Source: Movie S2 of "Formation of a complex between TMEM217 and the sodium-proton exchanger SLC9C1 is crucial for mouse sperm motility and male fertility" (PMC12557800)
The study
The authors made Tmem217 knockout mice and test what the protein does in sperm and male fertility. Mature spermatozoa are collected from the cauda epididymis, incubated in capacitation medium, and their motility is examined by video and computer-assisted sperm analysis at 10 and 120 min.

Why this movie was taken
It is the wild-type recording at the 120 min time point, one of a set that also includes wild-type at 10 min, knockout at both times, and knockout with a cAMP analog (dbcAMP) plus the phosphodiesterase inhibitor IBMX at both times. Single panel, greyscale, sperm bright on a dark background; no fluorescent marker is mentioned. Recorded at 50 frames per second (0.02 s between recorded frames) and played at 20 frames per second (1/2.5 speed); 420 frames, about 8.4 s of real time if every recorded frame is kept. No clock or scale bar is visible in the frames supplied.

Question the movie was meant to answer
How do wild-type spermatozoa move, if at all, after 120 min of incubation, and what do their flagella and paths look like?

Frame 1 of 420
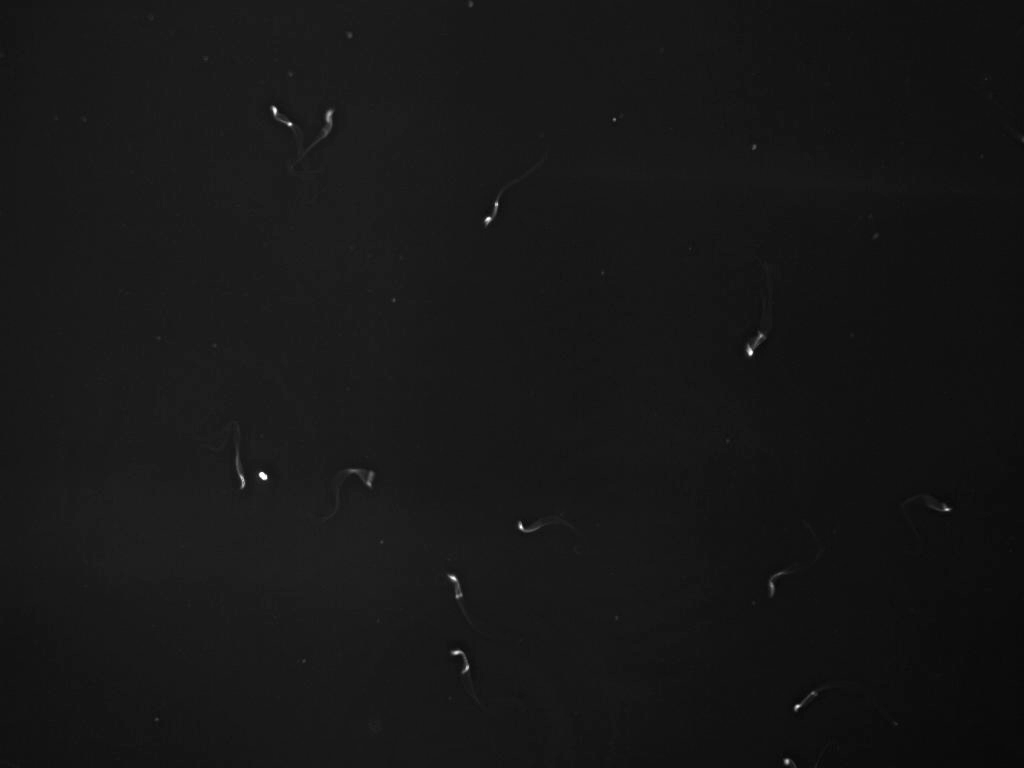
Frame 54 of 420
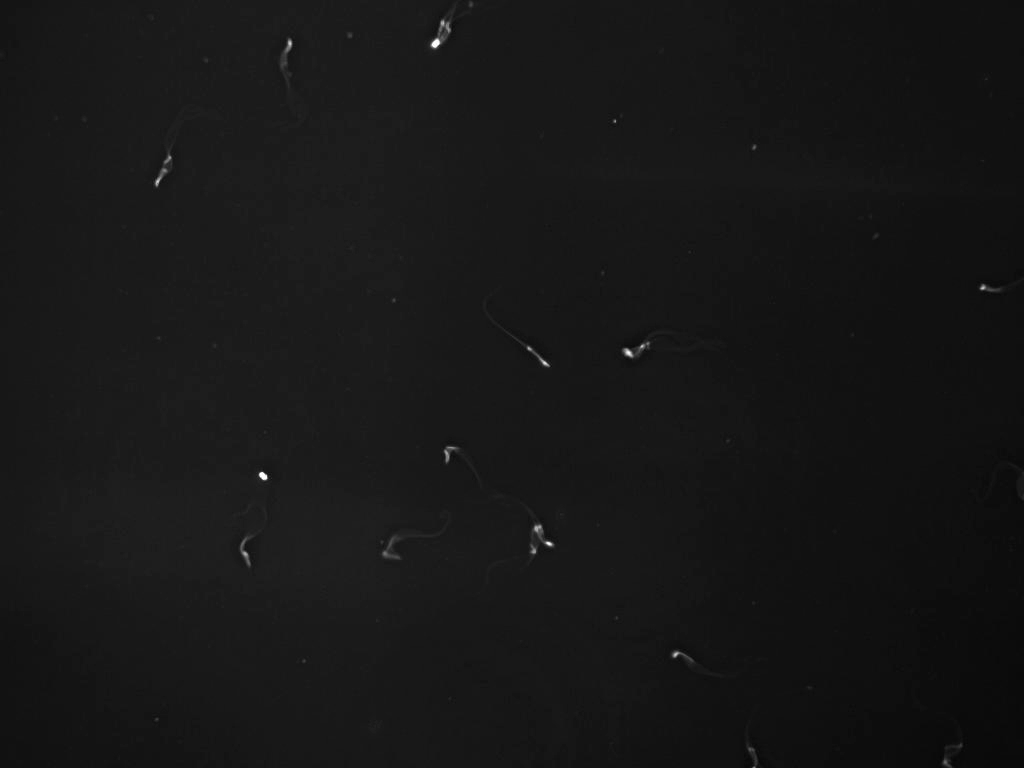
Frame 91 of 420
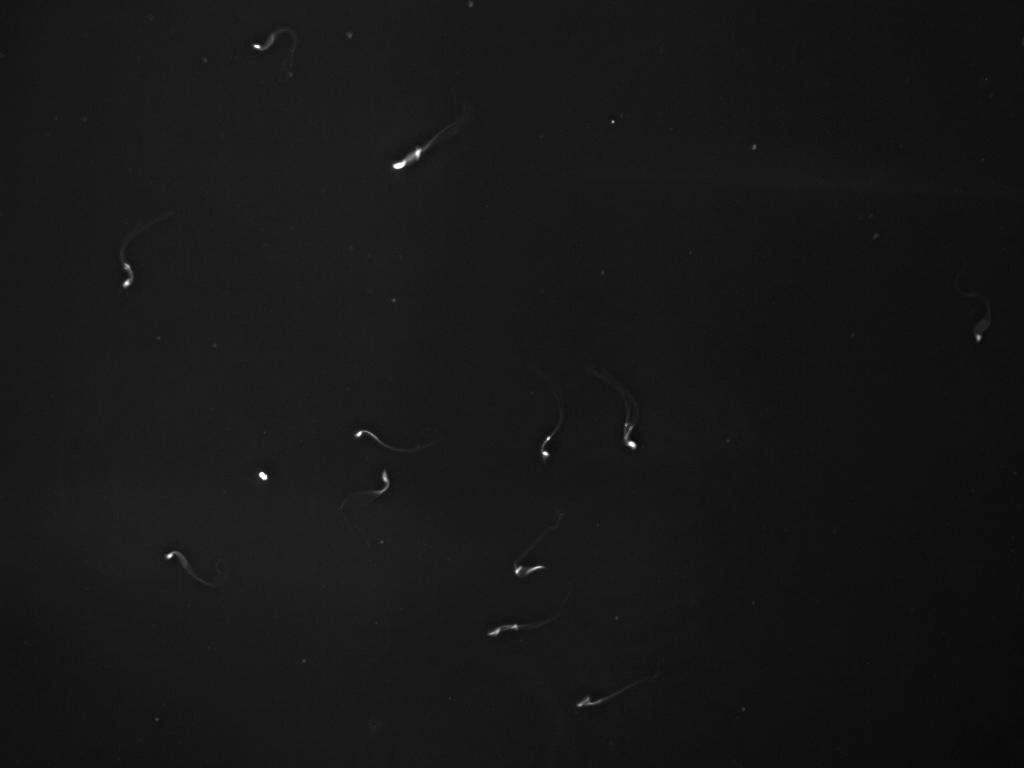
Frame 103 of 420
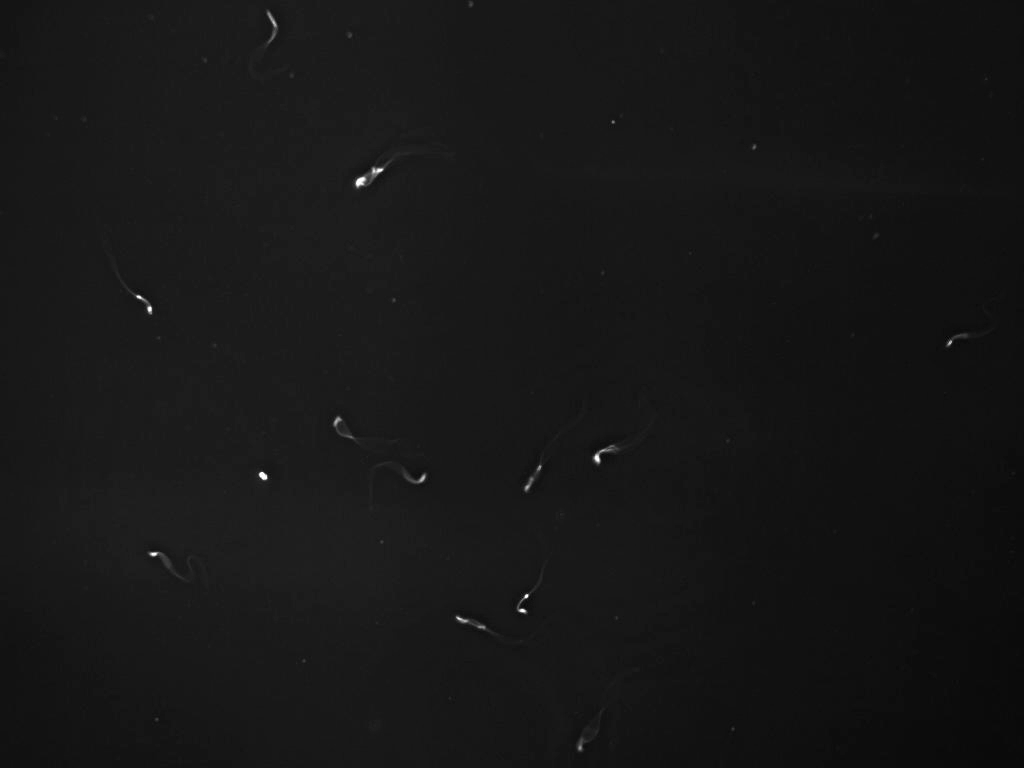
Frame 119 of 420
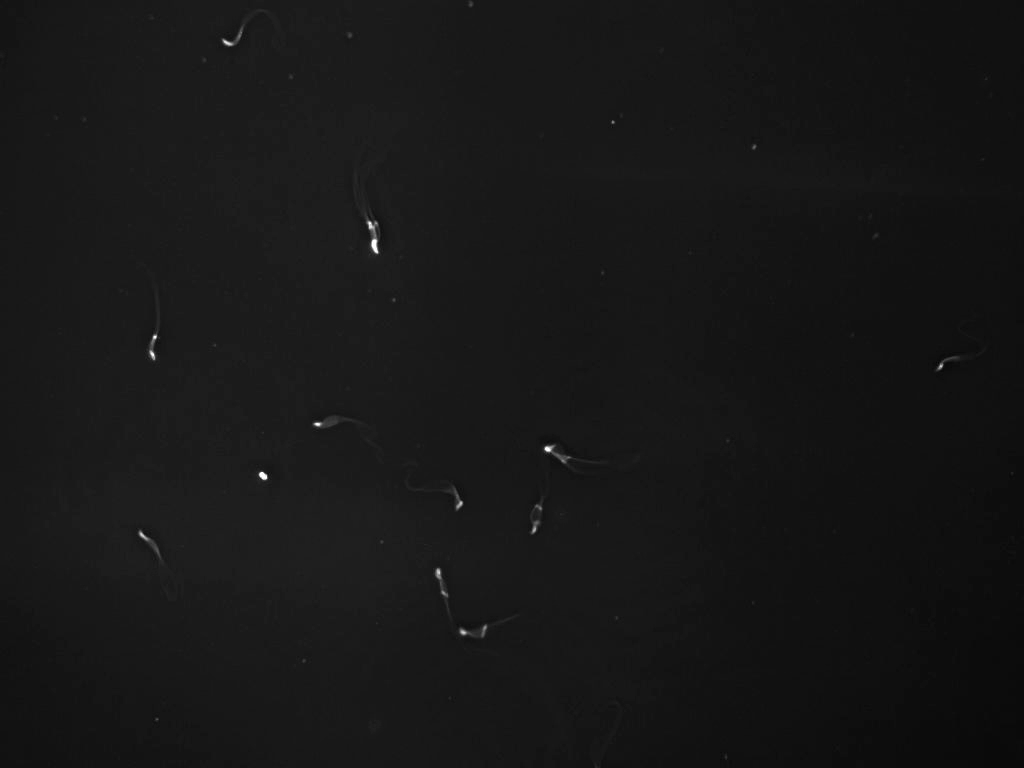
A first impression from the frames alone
One sperm starts beside the particle, circles back to it, then makes much tighter loops around the same place. SEEN: Linking positions across the sheets, the sperm next to the particle in frames 1-54 appears to make one wide clockwise loop (below it at frame 60, far left at 103-144, above left at 177-214), and reaches the particle again at about 226-240. Earlier notes treat the arrival as a new event. Afterwards it stays within about a visible body length: a tight clockwise loop (246-312), a second approach to the particle (312-324), then an anticlockwise loop (336-420). The later loops are roughly half as wide as the first. INFERENCE: A constant-bias circler would return by geometry alone, but the tighter loops and reversed sense after the two close approaches suggest that contact, local chemistry or a timed signalling change altered its beat. The particle's oval shape and size are roughly compatible with a detached sperm head, which is a guess. Mechanical contact can trigger calcium-dependent changes in some sperm, but calcium is not measured here.

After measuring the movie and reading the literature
Sperm loops near a speck without evident trigger
One normal mouse sperm really does circle back to an immobile speck and then loop more tightly and finally the other way round, but it began tightening before touching the speck, and other sperm in the same film change their turning far from it, so this single case gives no evidence that the speck was the cause.

What cannot be tested comes first: this is one cell and one particle in one movie, calcium and head side are not recorded, and the particle is unidentified. No causal claim is possible either way.

The path is real. One wild-type sperm, followed through all 420 frames (gaps checked), makes a clockwise loop of about 60 px radius, merges in image with the bright particle at 235-236, makes a clockwise loop of about 26 px, approaches again at 325, and ends with a rough anticlockwise loop of about 30 px.

The reading that contact altered its beat is not supported. The return is geometry: a circle fitted to frames 60-200 already passes about 13 px from the particle. The order is wrong for a contact trigger: turning rose from 18 to 122 deg/s with the head 40-67 px away, and backward-only fits, though noisy, show a sharp turn by frame 220, about 0.3 s before contact. A counter-turn also began before the closest second approach, although the sustained anticlockwise turn came after it.

Other sperm change their turning away from the particle. A fixed rule gave 3 events in 290 frames for this cell and 9 in 1,495 frames for others, in 5 of 15 track fragments, 79-813 px from the particle. P was 0.21-0.59 over four window lengths; such small counts cannot exclude a modest effect. One fragment holds 4 of the 9. Of two other close passers, a sperm bundle and a single sperm, neither looped there. In Movie S6, 25 of 62 fragments changed turning, and 2 of 41 events lay within 20 px of a detected static object; those are drug-treated knockout sperm. Movie S1 shows no response at a similar particle, on four short fragments.

Against my reading: this cell's peak turn (231 deg/s) is the highest of 12 tracks scored, next 202, and coincides with contact; head-wiggle amplitude rises afterwards from 3.5 to 5.2 and 7.3 px. A mechanical nudge added to a turn already under way remains possible, and passing sperm at 183-226 are an equal confound.

The likely biology is known: mouse sperm that do not roll circle because the beat is asymmetric, and a spontaneous roll reverses the sense (PMC4354980). That this cell rolled, or that its beat asymmetry changed, is inference. The source paper gives only population motility and velocities in Figs 3 and 6, and no SI figure legend concerns motility. The finding is real but ordinary. A fair test needs many passages past inert beads with head orientation and calcium recorded.

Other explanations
1. Mechanical contact adds to or prolongs the turn (about 15%). For: images merge at 235-236 and a sharp turn follows at 236-240; turning is highest around then. Against: turning already rising at 205-220 and still high at 281-300 with the head 52-70 px off; 0 of 2 other close passers looped; S1 passages (weak).
2. Encounter with other sperm (about 6%). For: a single sperm crossed at about 183-190 and a bundle's tails lay beside the cell at 214-226, overlapping the onset. Against: one coincidence; does not explain the later reversal.
3. Chemical or calcium signal from the particle (about 3%). For: the cell lingers. Against: geometry explains the return; the cell moves out to 117 px. Not measured: calcium, particle identity.
4. Two cells or a tracking error (about 1%). Against: continuous track plus viewed frames, including the crossing at 183-194.

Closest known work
PMC4354980 (Babcock, Wandernoth, Wennemuth 2014; opened, passages read). Mouse sperm that do not roll swim in circles set by beat asymmetry; left cheek gives clockwise, right cheek anticlockwise, in more than 50 cells without exception; infrequent rolls abruptly switch the sense with no stimulus applied. Same: species, circling, reversal. Differs: head side is resolved there; the passages read do not measure loop tightening or passage by an inert particle; the authors cannot exclude surface irregularities as a cause of rolling. Left as new here: only one anecdote of tightening around a contact, with no evidence of cause.
PMC8812456 (opened): free-swimming, progesterone-stimulated human sperm switch behaviour, with calcium oscillations in 12 of 35 cells. Same: switching of swimming. Differs: species, stimulus, calcium measured.
PMC8387022 (not opened; abstract opening only): bovine rolling allows progress with an asymmetric beat.

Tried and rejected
Correction to my first draft: it counted 7 events in other cells with nearest-to-farthest 79-712 px and P about 0.16; the listing of a check, recounted in checks, gives 9 events, 79-813 px, P = 0.26. Two-cell identity (rejected). Repeated frames and particle drift (none). Smoothing leakage across the contact (backward-only fits still put the onset earlier, but are noisy). Beat-frequency switch: peaks 11.4-13.6 Hz, no clear step at contact; 12.6 Hz in frames 225-305 against 13.6 Hz before. First batch over the other movies gave no output. Not done: micrometre calibration, particle identification, head-side reading, S3 and S4 scoring. Track fragments are not all independent cells. S6 static objects were found by a brightness threshold, so faint ones may be missed and slow sperm may be included.

